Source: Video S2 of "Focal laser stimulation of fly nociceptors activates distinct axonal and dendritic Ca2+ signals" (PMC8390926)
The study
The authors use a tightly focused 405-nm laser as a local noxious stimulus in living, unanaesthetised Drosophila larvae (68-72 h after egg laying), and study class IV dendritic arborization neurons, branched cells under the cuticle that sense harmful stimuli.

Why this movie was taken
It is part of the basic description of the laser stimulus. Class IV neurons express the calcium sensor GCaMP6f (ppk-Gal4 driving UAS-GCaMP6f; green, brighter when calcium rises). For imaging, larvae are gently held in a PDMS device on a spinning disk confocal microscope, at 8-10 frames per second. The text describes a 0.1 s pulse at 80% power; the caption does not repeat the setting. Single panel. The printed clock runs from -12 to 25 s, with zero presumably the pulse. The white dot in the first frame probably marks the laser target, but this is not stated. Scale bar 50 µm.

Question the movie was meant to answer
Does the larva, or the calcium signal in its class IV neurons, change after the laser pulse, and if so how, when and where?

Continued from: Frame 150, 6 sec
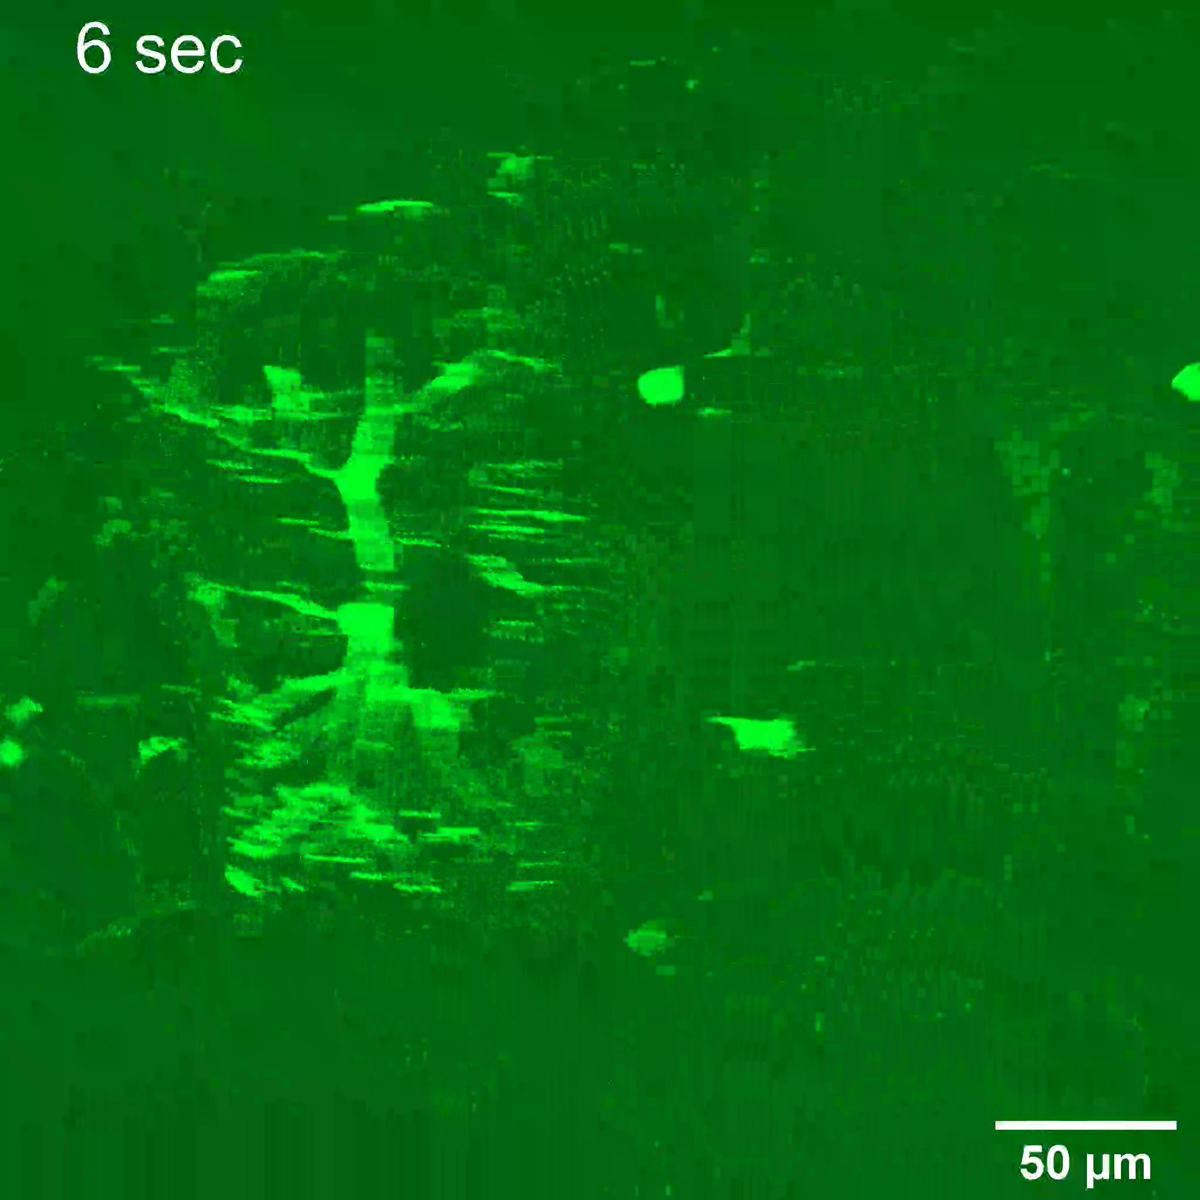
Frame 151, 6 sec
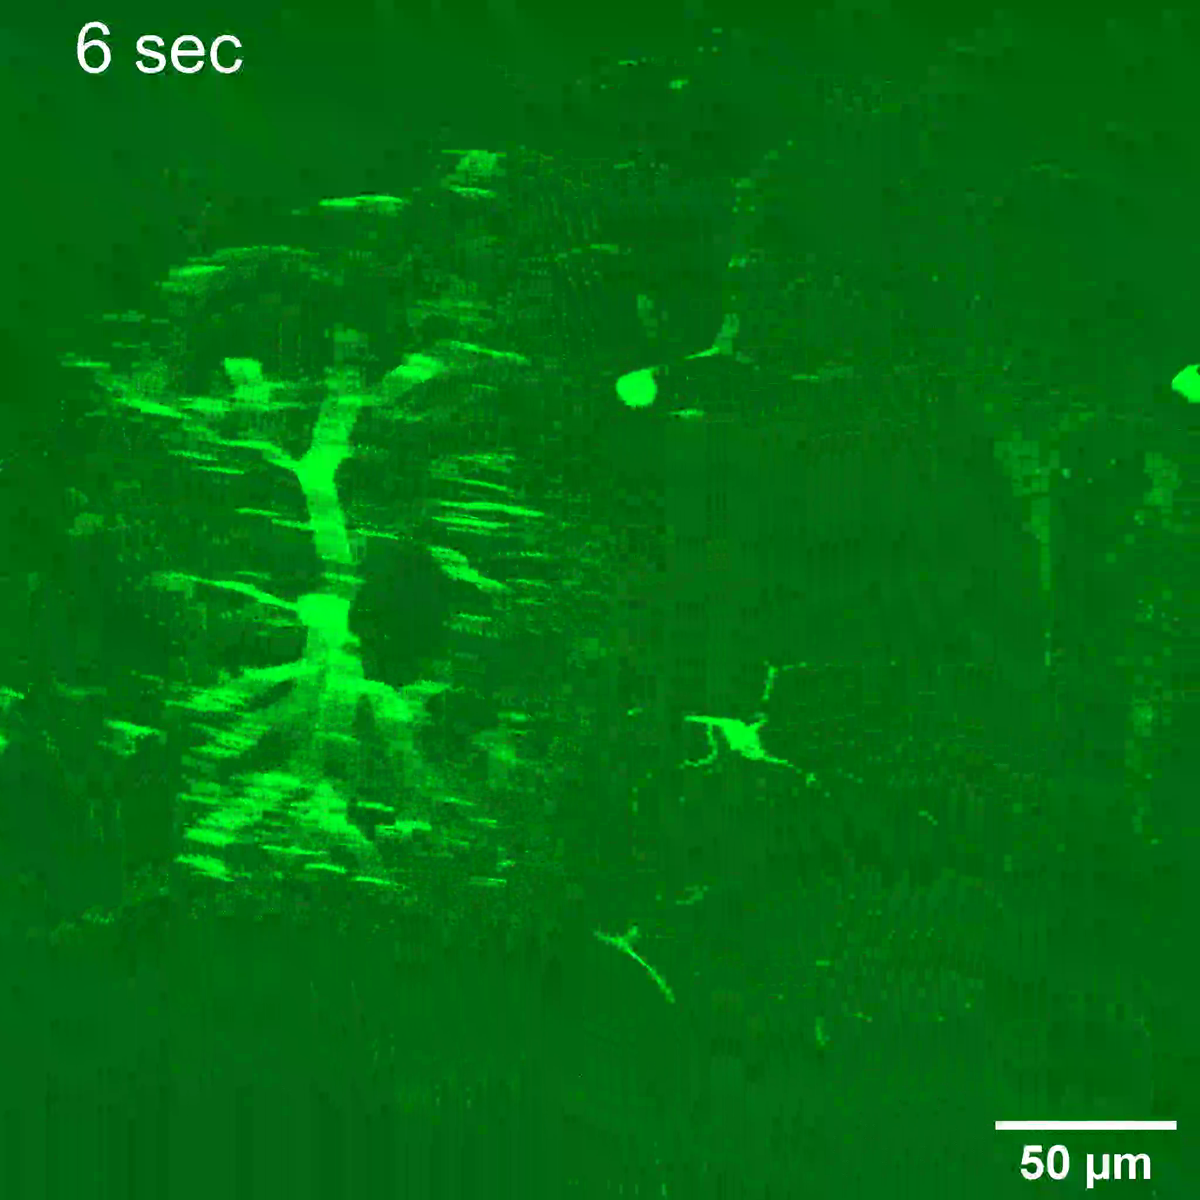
The larva's contraction keeps pulling body wall toward the close pair, but muscle behind it appears to be letting go, which strengthens the travelling-wave idea. The targeted neuron still moves about 11-12 µm that way, whereas the two far neurons slow to about 6-7 µm, roughly half their previous step. Spacing between them therefore lengthens by about 3-5%, after merely holding last time. The soma at the field edge stays nearly still, so tissue behind the far cells probably keeps stretching too. On the leading side shortening seems to continue, but the pair is leaving view and cannot be measured well. Relaxation behind a moving contraction would produce this, though passive tissue lagging a local pull still could.

As they slow, the far neurons regain compact somata and thin dendrites, so their earlier elongation was motion blur; these branches are neither new growth nor a calcium rise. GCaMP6f stays bright in the still-smeared targeted neuron, giving no sign of recovery.

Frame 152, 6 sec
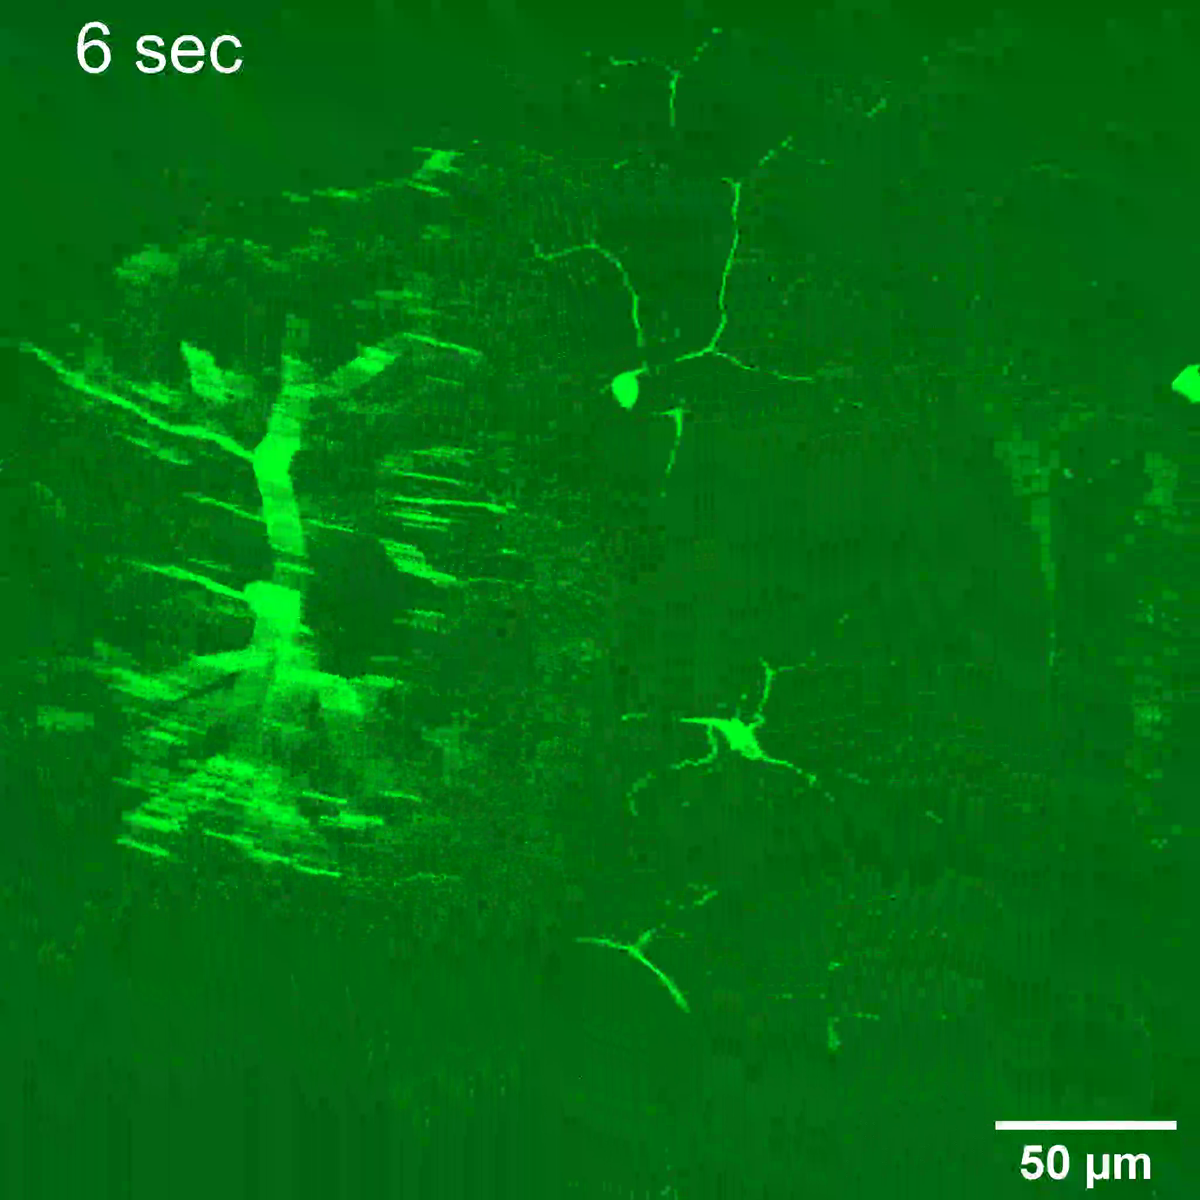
The larva's contraction still carries the targeted neuron forward, but the body wall behind it has nearly stopped, so the stretching zone has advanced toward this cell. The targeted soma moves about 14 µm toward the close pair's side, whereas the two far neurons move only about 1-3 µm. Spacing between them lengthens by roughly 6-11%, more than in the previous step, while tissue behind the far cells now stretches little. Halting that spreads forward from one region to the next is what relaxation behind a travelling muscle wave would produce. Passive tissue held back by the device while muscle ahead pulls could look the same, and the pair has left view, so shortening ahead cannot be checked.

The far neurons' thin dendrites reappear as their tissue stills, while their somata show no convincing GCaMP6f rise, so stretching again does not visibly excite them. The targeted neuron stays bright, but smearing prevents judging recovery.

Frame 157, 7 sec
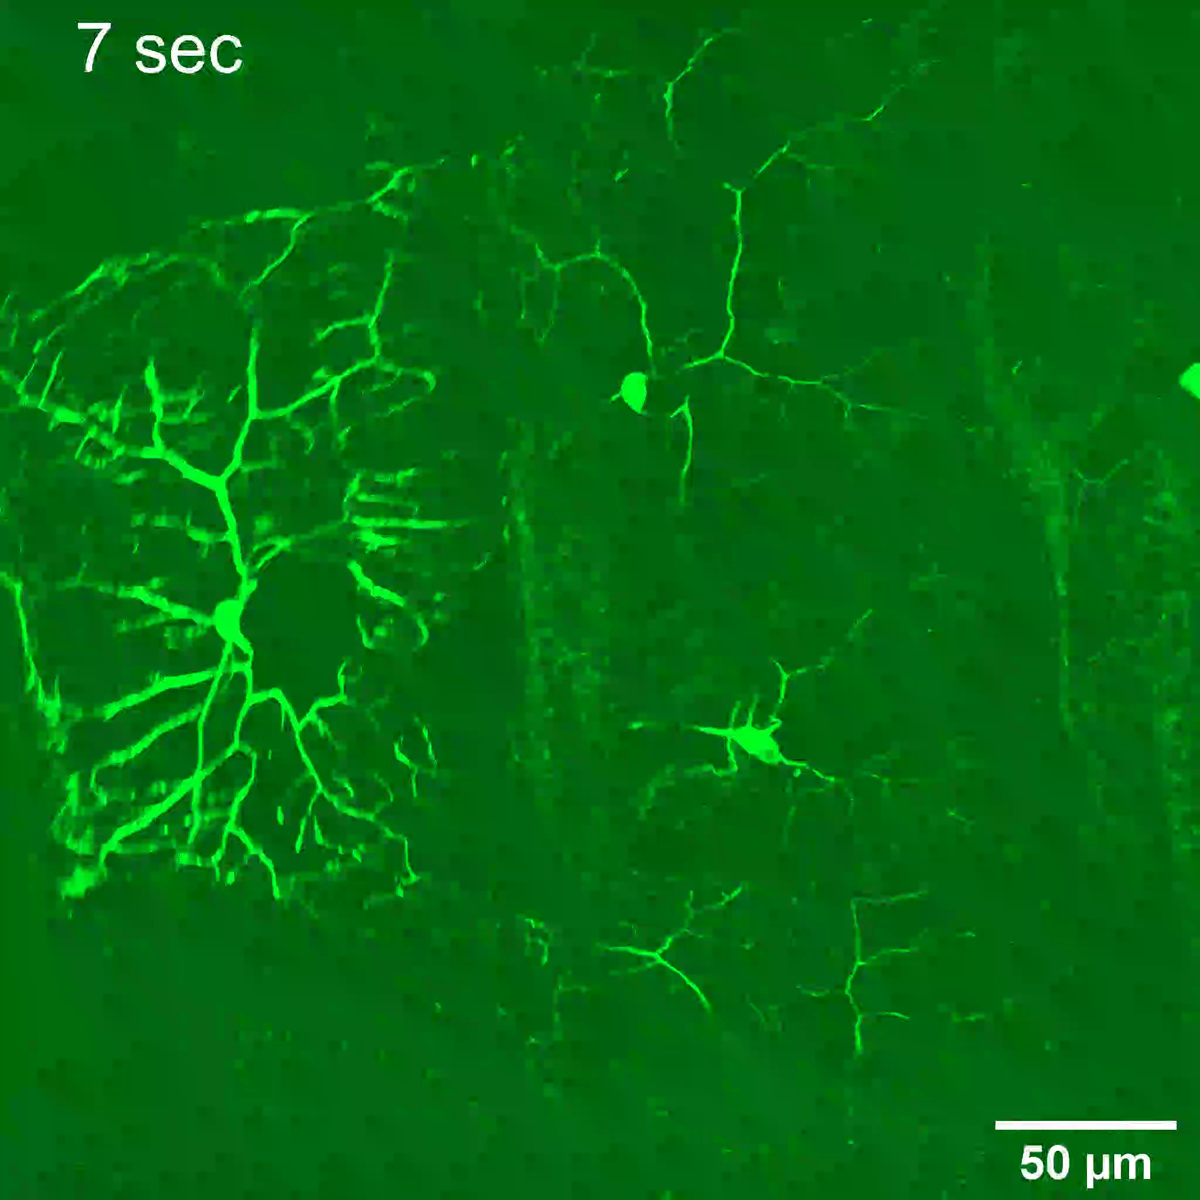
The halt in the larva's movement has now reached the targeted neuron. Its soma covers a last 12 µm or so toward the close pair's side, almost all within the first 0.2 s, then stops moving that way and slides about 6 µm along the bands. The two far neurons hold still, then move back 3-5 µm. Spacing between them and the targeted cell grows by about 11-14%. A stop that spreads forward, followed by backward motion, fits muscle relaxing behind a travelling contraction, though elastic recoil against the device could also contribute.

As the tissue slows, the targeted arbor sharpens, confirming that its broad trunks were motion blur. Soma, trunks and peripheral twigs are all still bright about 7 s after the presumed pulse. In other neurons GCaMP6f signals from brief firing fade within about a second, so calcium is probably still entering or a large load is clearing slowly; saturation could hide a partial fall. Neighbouring somata, stretched again, show no convincing rise.

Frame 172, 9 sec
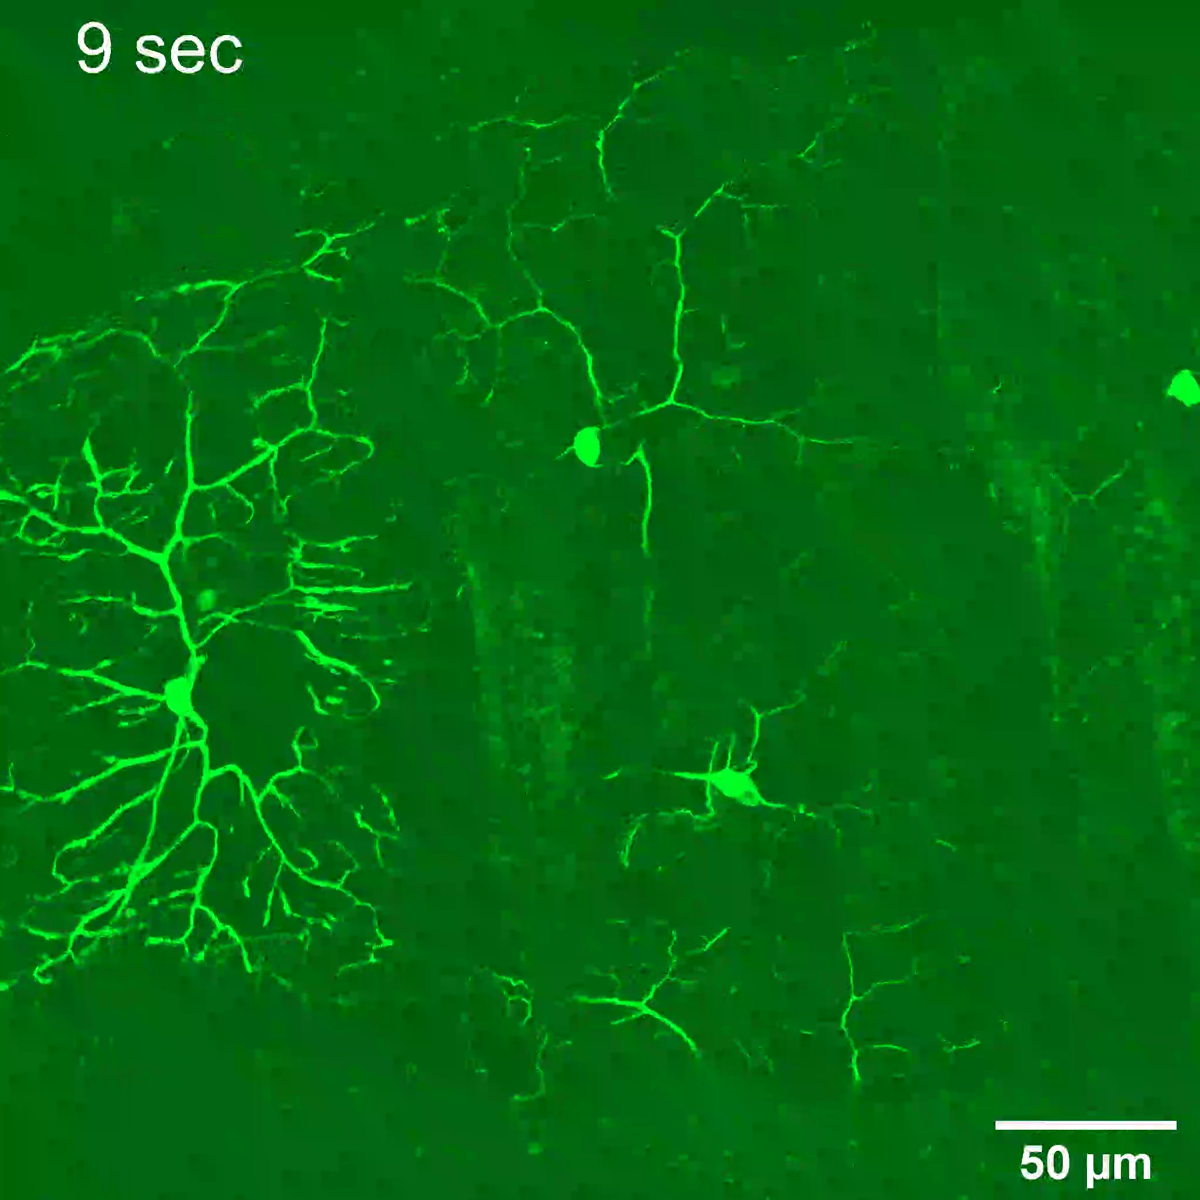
The larva has gone from rapid contraction to a slower sliding and twisting of its body wall. The targeted neuron travels about 25 µm, mostly along the bands and mostly as a steady creep. The two far neurons follow by about 20 and 13 µm, and the soma at the field edge moves only about 3 µm. Spacing grows by about 3-4% between the target and the far cells, and by 6-8% behind them. This graded shear suits sustained, uneven muscle tone or elastic recoil under restraint. The far neurons' earlier backward motion has reversed, so it was weaker evidence for relaxation behind a wave than the last note suggested.

The targeted arbor turns about 3° but keeps its proportions, so it rides with the tissue. GCaMP6f still fills its soma, trunks and twigs about 9 s after the presumed pulse, which points to persistent or slowly cleared calcium. The trunks look thinner, but the neighbours sharpen too, so reduced blur explains this better than recovery. Neighbouring somata show no convincing rise.

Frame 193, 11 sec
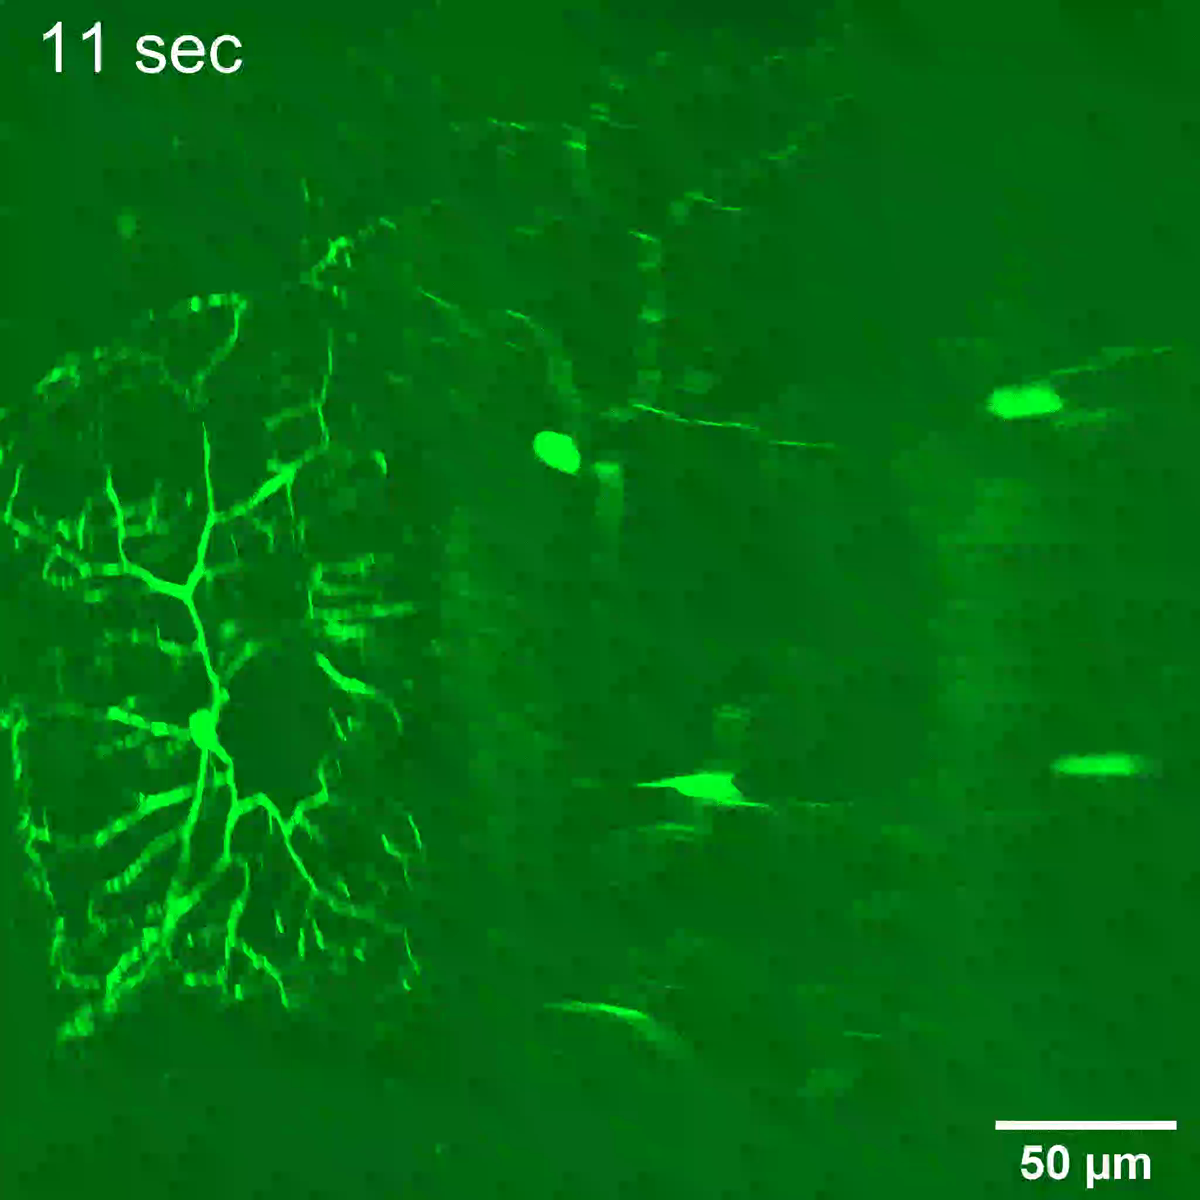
The larva begins a second strong contraction after its slow creep dies out. The targeted neuron first slides about 13 µm along the bands, slowing steadily, and the whole patch then drifts 6-8 µm away from the close pair's side. In roughly the last 0.4 s, the soma at the field edge rushes almost 50 µm toward the targeted cell. The two far neurons move about 13-16 µm the same way, while the target only backs up about 4 µm along the bands. Spacing falls by about a fifth behind the far cells but only 8-10% ahead of them. Shortening that is strongest in the distant segment suits another muscle wave heading toward the pair's side, as in crawling, though restrained escape remains possible.

Just before this contraction, the targeted arbor was sharp and GCaMP6f still filled its soma, trunks and twigs, far above the level before the pulse. Compared with similarly slow frames at 3 s, however, its rise above rest has shrunk by about a quarter, while the neighbours have not dimmed. Calcium is therefore probably high but slowly falling, as pumps and exchangers outpace whatever entry continues; saturation may hide part of the fall. Twigs now smear with movement. The strongly displaced neighbours show no convincing rise.

